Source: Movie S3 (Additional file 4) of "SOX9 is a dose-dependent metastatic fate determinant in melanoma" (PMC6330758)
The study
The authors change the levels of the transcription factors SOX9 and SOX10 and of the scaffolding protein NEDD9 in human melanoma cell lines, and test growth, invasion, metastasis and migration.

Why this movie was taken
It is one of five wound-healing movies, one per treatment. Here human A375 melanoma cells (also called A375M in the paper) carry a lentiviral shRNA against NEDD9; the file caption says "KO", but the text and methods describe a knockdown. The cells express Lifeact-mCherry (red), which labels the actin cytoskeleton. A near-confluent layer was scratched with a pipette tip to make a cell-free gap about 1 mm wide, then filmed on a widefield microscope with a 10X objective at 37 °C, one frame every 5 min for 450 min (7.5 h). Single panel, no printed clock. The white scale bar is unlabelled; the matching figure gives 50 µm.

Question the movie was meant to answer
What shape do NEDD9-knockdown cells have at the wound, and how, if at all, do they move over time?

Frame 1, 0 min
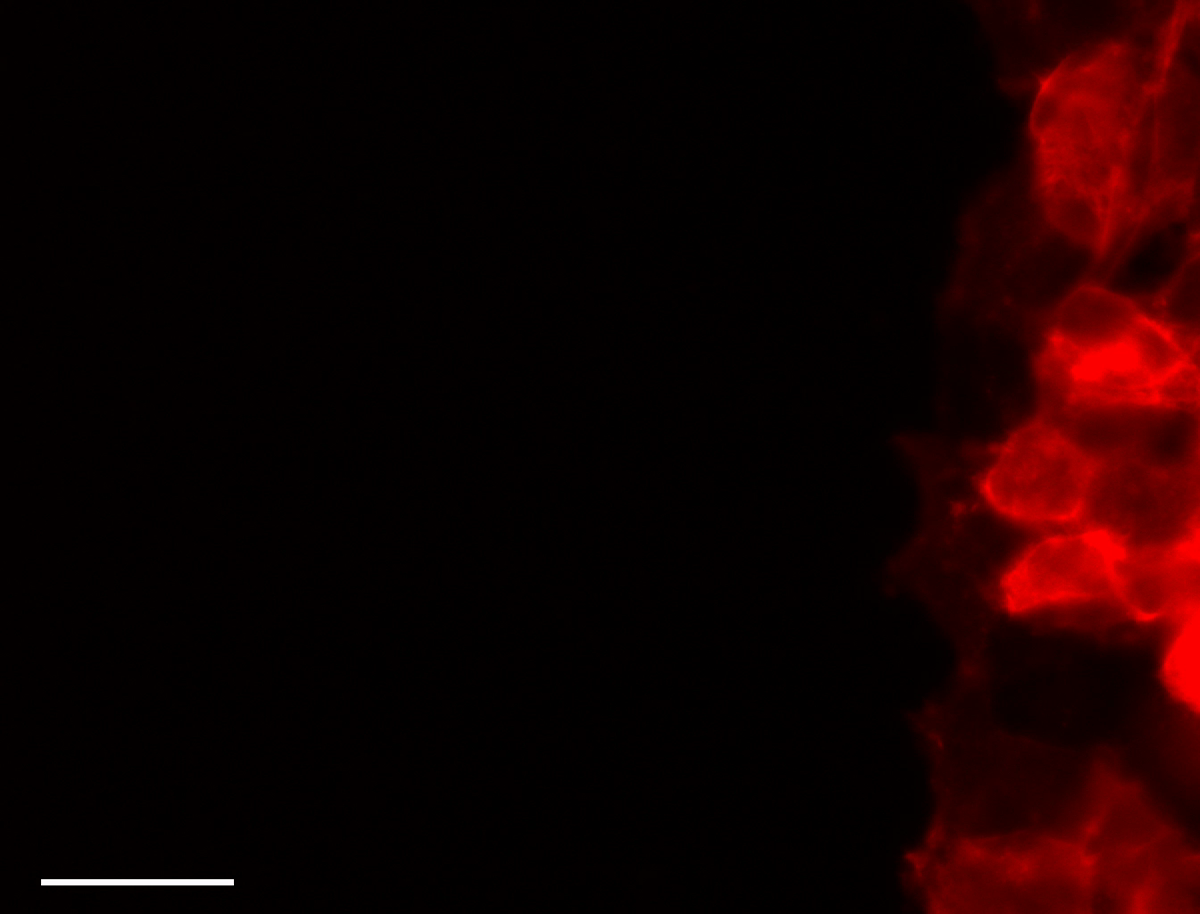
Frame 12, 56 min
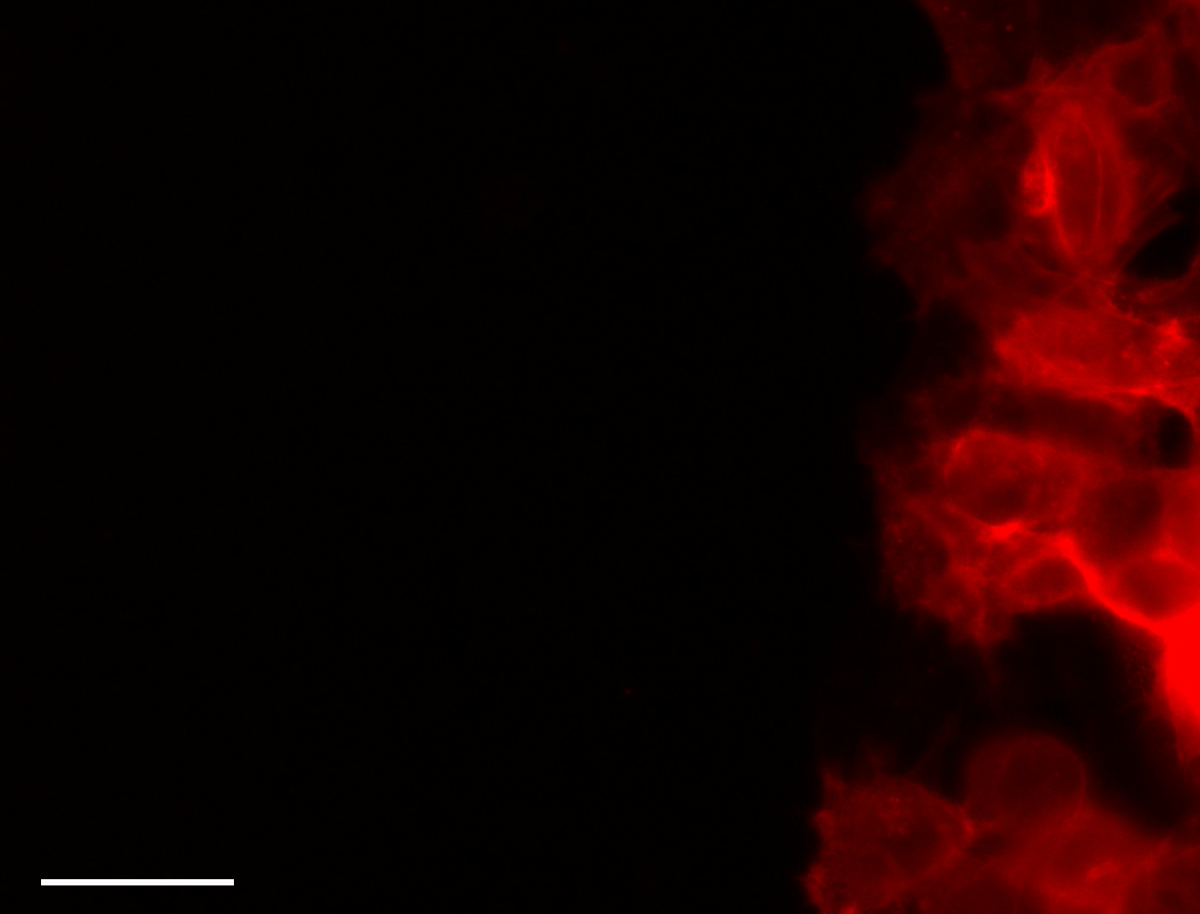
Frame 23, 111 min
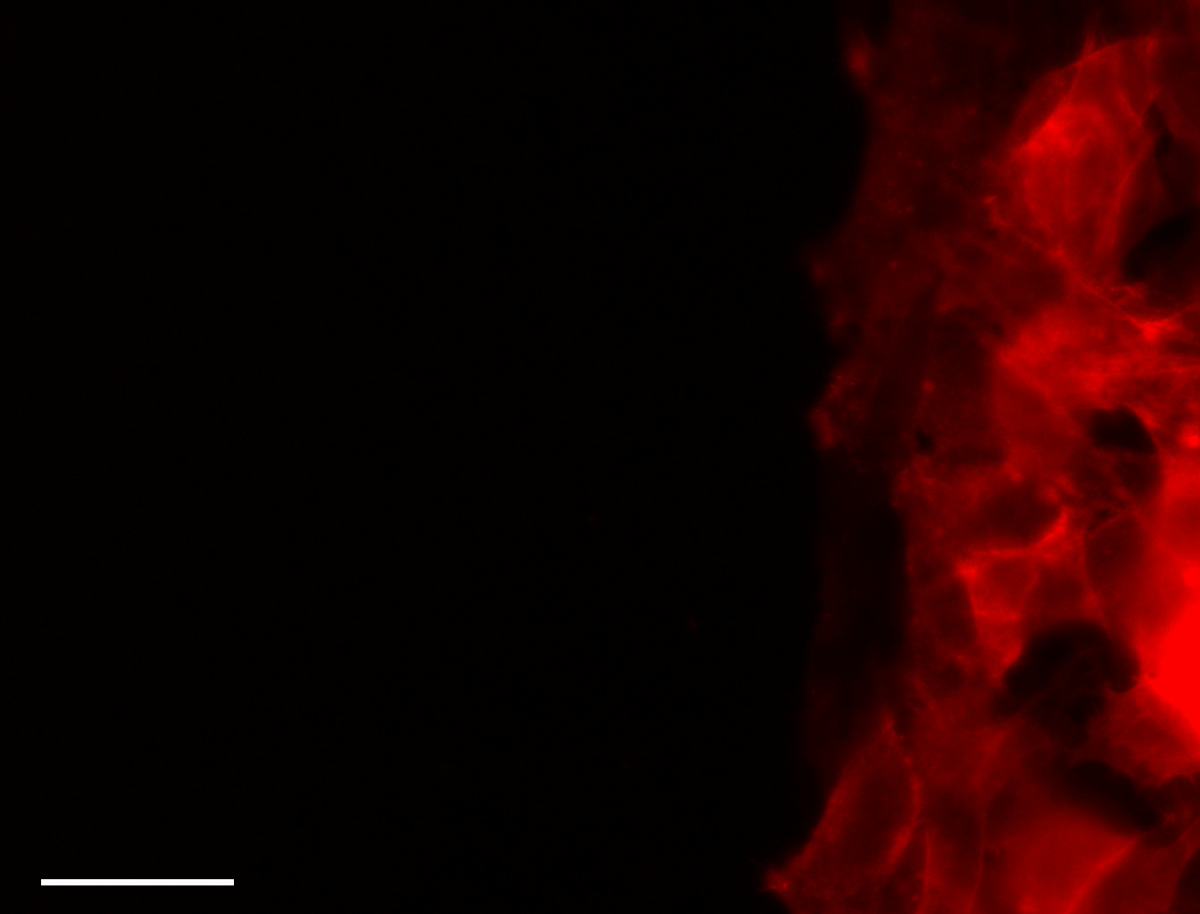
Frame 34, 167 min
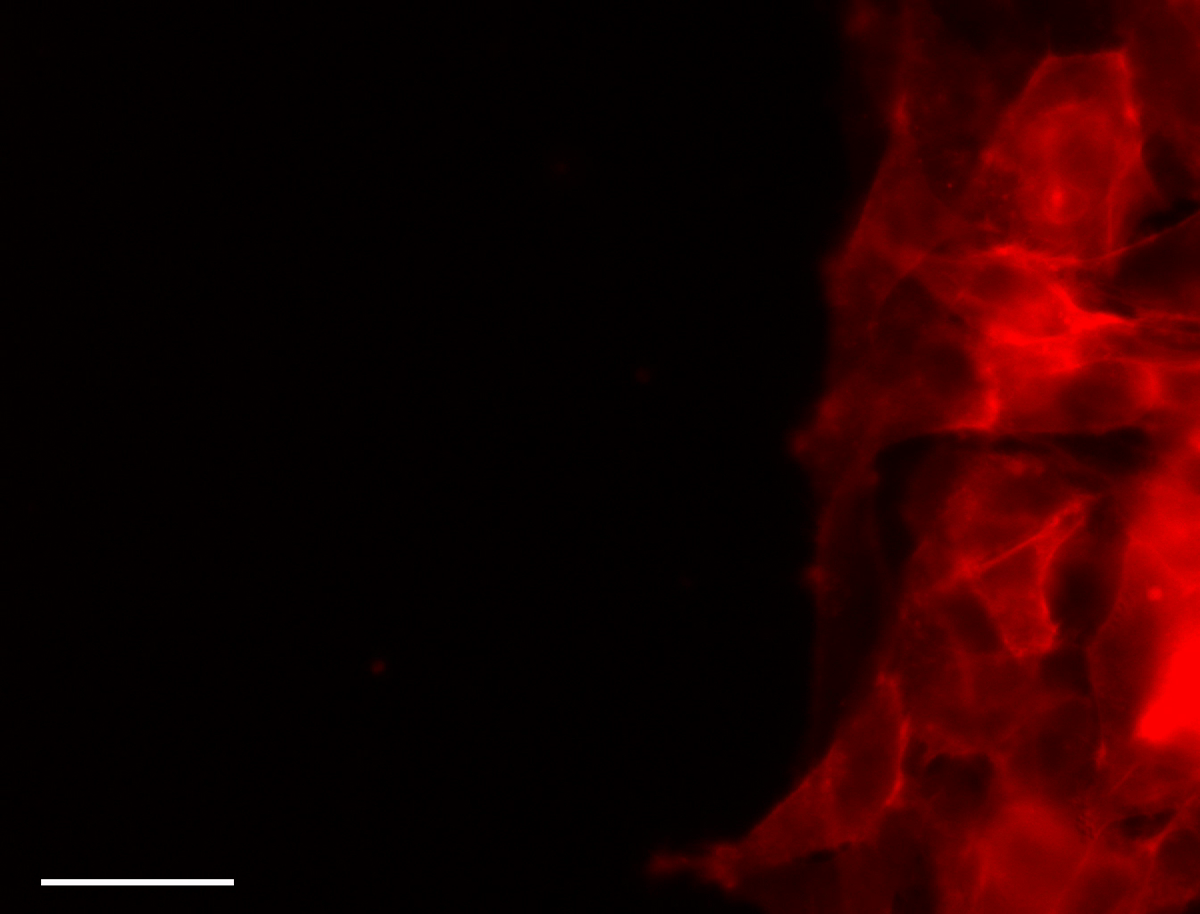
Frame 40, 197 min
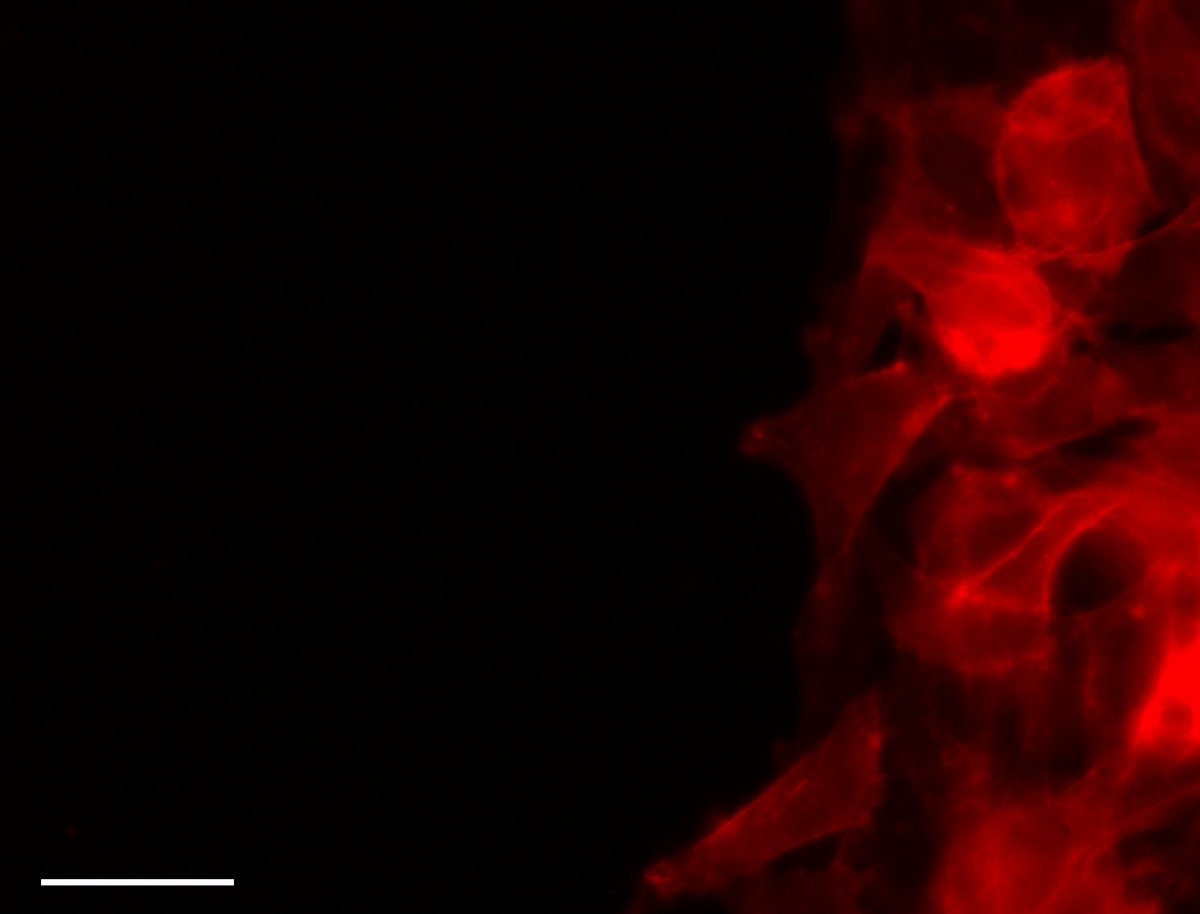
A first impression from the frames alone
Cells round up and respread without dividing: contractile cycling or failed mitosis?. Seen: the central cell is a near-sphere with a strong Lifeact rim by 10 min, is still rimmed at 76 min, then flattens with no clear daughter pair. The bright follower is nearly round at 197-217 min and is angular again by 228-238 min. The notes read this as Rho-driven contractility. There is an alternative they do not consider. In other work NEDD9 (HEF1) also acts in mitosis, through Aurora A at the centrosome and through control of RhoA in cytokinesis, and changing its level disturbs division. A cell that rounds for more than an hour and respreads as one could therefore have failed mitosis or cytokinesis. The notes say clearly round cells in the scrambled-shRNA movie do divide. Both causes are inference, and the follower's short, asymmetric rounding fits contractility better than the central cell's does.

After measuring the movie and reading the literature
Round wound-edge cells: failed division not shown
Two melanoma cells at a scratch edge look round for a while and then flatten without visibly splitting, which fits spreading after the scratch in one and brief contraction or crowding in the other at least as well as failed division, but without a nuclear label neither cause can be proved.

The test that would decide this, a chromatin label with nuclei counted afterwards, cannot be run: these movies carry only Lifeact, there is one movie per treatment, and cells overlap. What follows is about two cells.

Seen. Two of two named cells are compact and later flatten with no division visible. The central cell does not round up on film: it is compact in frame 1, like its neighbours along the fresh scratch, and then spreads. It is about 24 um across and near-round for only 40 min; by 51 min its axis ratio is 0.66 and by 71 min 0.52. 'Rounded for more than an hour' is therefore wrong for what was filmed. The follower does round: circularity rises from about 0.5 to 0.73-0.76 at 197-222 min, then falls to 0.66. It remains attached and shows no furrow.

Yardstick. Two scrambled-shRNA cells are 37-41 um across just before splitting, with daughters of 25-30 um; a SOX9-rescue cell stays round at 31-36 um for about 110 min and then splits. Long rounding alone does not mean failure. The central cell is smaller than three of three measured mitotic cells, and the follower is less round than these three were for most of their rounding.

Against my reading. The central cell's axis ratio reaches 0.94, as high as in dividing cells. A bright rim does not exclude mitosis, since one cell in the SOX10 KD+NEDD9 OE movie is rimmed and later appears to divide. The follower's size overlaps the SOX9-rescue mitotic cell, and its core later halves in summed intensity and shrinks to 25 um, as a daughter might; but the dim cell below it was already there.

Inferred. The central cell is most likely a margin cell respreading after the scratch; SOX10-knockdown margin cells do likewise. It could instead be a daughter of an ordinary division that ended before filming, with the compact cell below as its sister. The follower is most likely a brief contraction or crowding with overlap. Rho as driver is untested here: the paper measured about 20% more active RHOA in bulk (Fig. 8f).

Literature. The paper reports no division analysis where I searched, and Fig. 7, Fig. 8 and the supplement show none. The nearest paper opened links reduced NEDD9 to delayed mitotic entry; the RhoA and M-phase paper was unavailable. Failed mitosis is possible and not disproved, but little in the pixels favours it. Nothing new remains beyond two described cells, so interest is low.

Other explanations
1. Failed mitosis or cytokinesis in the central cell (about 8%): for - no daughters seen, axis ratio up to 0.94, NEDD9 has known mitotic roles; against - smaller than 3 of 3 measured mitotic cells, never seen to round up, near-round for only ~40 min of film, flattens with its neighbours.
2. Central cell is a daughter of a normal division finished before filming (about 20%): for - 24 um is close to the 25-30 um scrambled daughters; a compact neighbour lies directly below with a bright junction and both spread together; against - parent not filmed, other margin cells equally compact, the two differ in brightness and shape. (The remaining ~7% is a dying, piled-up or out-of-focus cell.)
3. Failed or hidden division of the follower (about 15%): for - size, brightness, curved line, later smaller and dimmer core; against - incomplete rounding, tethered, no furrow, lower cell pre-existed.
4. Mainly a projection artefact of overlapping cells (about 25% for the follower): for - two overlapping parts visible at 177-192 min; against - the outline becomes smoother at 197-222 min.

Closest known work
Nearest opened besides the source: PMC2941750 (by passages). NEDD9 at centrosome, midzone and midbody; Smurf2 loss lowers NEDD9, impairs Aurora A and delays mitotic ENTRY. Same: NEDD9 has a division role. Different: delayed entry does not by itself predict longer rounding; no melanoma wound edge, no Lifeact. Its reference list names Dadke 2006, 'Deregulation of HEF1 impairs M-phase progression by disrupting the RhoA activation cycle' (title only; PMC1382310 could not be opened): closest to the proposed mechanism, unchecked.
PMC6330758 (source, opened): RHOA up, RAC1 down with NEDD9 KD. Same: a contractility route. Different: no single-cell rounding events.
PMC3167843 (not opened; abstract opening only): cell-sheet retraction after denudation in a microfluidic assay. Same: edge retraction. Different: epithelial sheet.
Left as new: only the description of two cells; no new mechanism.

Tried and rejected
Hidden daughters of the follower: a dimmer cell below it was present beforehand. Furrow in the central cell: the 'ring plus right lobe' at 51-71 min has no constriction. True division in the knockdown movie: a compact pair at 318-353 min looks like an elongated cell retracting beside another, not a clear division. Discarded: thresholded traces that merged with neighbours (SOX10 KD+NEDD9 OE cell, tethered frames of scrambled cell 1), the follower trace at 253-263 min, where it takes in a bright tail, and the central trace after frame 15. The SOX9-rescue intensity profile is saturated (253) and was not used for rim comparison. Rim tracing was not run on control cells, so the two diameter methods were not cross-checked.

